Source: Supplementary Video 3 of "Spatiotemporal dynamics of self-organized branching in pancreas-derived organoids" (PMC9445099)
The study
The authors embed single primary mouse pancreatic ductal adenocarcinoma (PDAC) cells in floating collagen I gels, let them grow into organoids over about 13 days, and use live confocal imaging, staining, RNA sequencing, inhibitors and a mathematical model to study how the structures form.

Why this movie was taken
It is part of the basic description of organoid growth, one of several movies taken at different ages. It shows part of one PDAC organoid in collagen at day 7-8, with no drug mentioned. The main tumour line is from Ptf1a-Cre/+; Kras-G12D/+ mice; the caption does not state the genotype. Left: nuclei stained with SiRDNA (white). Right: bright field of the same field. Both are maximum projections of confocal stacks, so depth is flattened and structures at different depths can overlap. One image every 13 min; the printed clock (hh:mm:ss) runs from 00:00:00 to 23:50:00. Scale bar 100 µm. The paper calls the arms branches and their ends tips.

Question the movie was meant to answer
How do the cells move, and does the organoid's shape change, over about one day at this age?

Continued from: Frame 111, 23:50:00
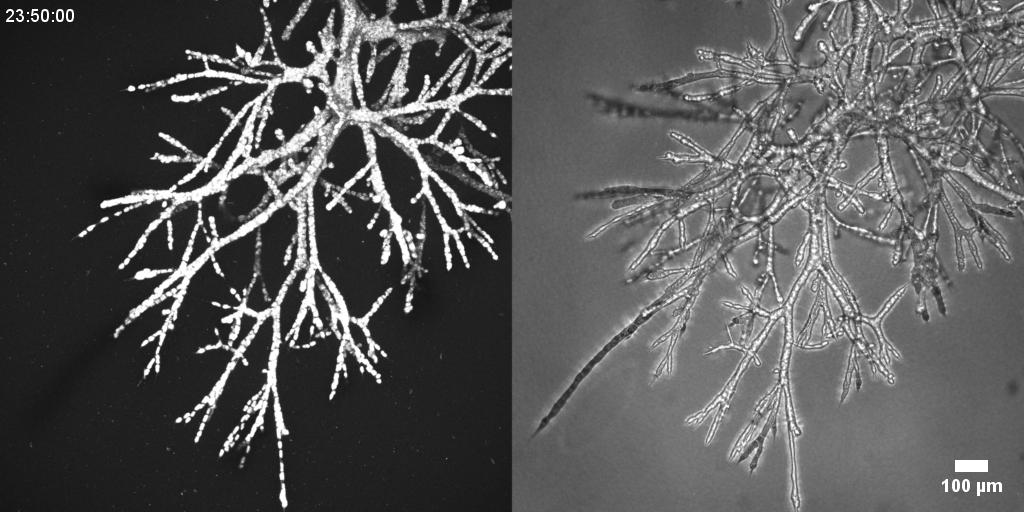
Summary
This organoid is a connected epithelium of carcinoma cells, with multicellular trunks leading into thin ends. Two phases stand out. Until about 10-12 h, the collagen is drawn inward: debris 0.8-1.3 mm from the core comes roughly 90-115 µm closer, while forks keep their spacing to about 10 µm. Cell contraction is the likely cause, but shrinkage of the whole floating gel is possible. Early in this phase, nuclei move both ways within a branch. From about 12:34 the gel moves part of the way back, a quarter to a half of the distance at most places, and nuclei in the distal branches move almost only outward, slowing after 20:48. Tips extend in bouts and several at a time: the out-of-focus outermost arm by about 340 µm over the day (tilt may contribute), a tip facing open gel by about 190 µm, and the lowest branch by roughly 150-200 µm before it reaches the edge of the field near 23:24. One end on a lower branch first draws back and blunts by about 02:10, then puts out two points by 05:38 that become two long prongs. Trunks and main forks persist.

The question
The movie answers much of it. Shape changes by tip extension, side shoots and a tip split, at average speeds of about 5-15 µm/h with pauses, and no established branch is lost. Cells move along the branch axis. Between 00:13 and 05:38, nuclei in the middle of one branch travel coreward at about 6-7 µm/h while those nearer its outer fork travel outward; later, distal branches stream outward at about 3-15 µm/h, and in a slowing tip the followers arrive faster than the leader advances. Mammary organoids in floating collagen show comparable two-way motion, with coreward phases matched to pulling on the gel and outward phases to its relaxation (PMC8115695, PMC10903482). That match here rests on one organoid. Single cells in thick trunks cannot be followed through the projection, repeated reversals of one cell were not established, and the share of new length from division is unknown. Brightening nuclei reflect dye accumulation and cannot be read as more cells.

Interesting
1. Side branches arise along established shafts. A nub on the lowest branch at 00:00 grows into a shoot about 120 µm out from the shaft axis and meets a shoot of the next fan by 17:33; a rounded cell beside the neighbouring branch joins it by about 02:50 and marks another side shoot. Lateral branching is well supported; fusion and the joining of a separate cell are uncertain in projection. Three-dimensional imaging with membrane and E-cadherin labels would test both.

2. Neighbouring ends grow at different rates: the stubby cluster becomes a star of thin, nucleated side branches that creep at about 5 µm/h to roughly 100 µm, while nearby arms extend two to three times faster. Local collagen, or the state of the tip cells, could decide this. The difference is clear, the cause a guess. Collagen reflection imaging, local laser softening and traction measurement could separate them.

3. A rounded swelling on the branch toward the outermost arm is there from 00:00 and moves slowly outward as it widens, with a small gap free of nuclei around 17:33-19:17. It could be a bud that proliferates instead of invading, or an early cavity. Confidence is low. EdU, apical-marker staining and imaging to later days would test this.

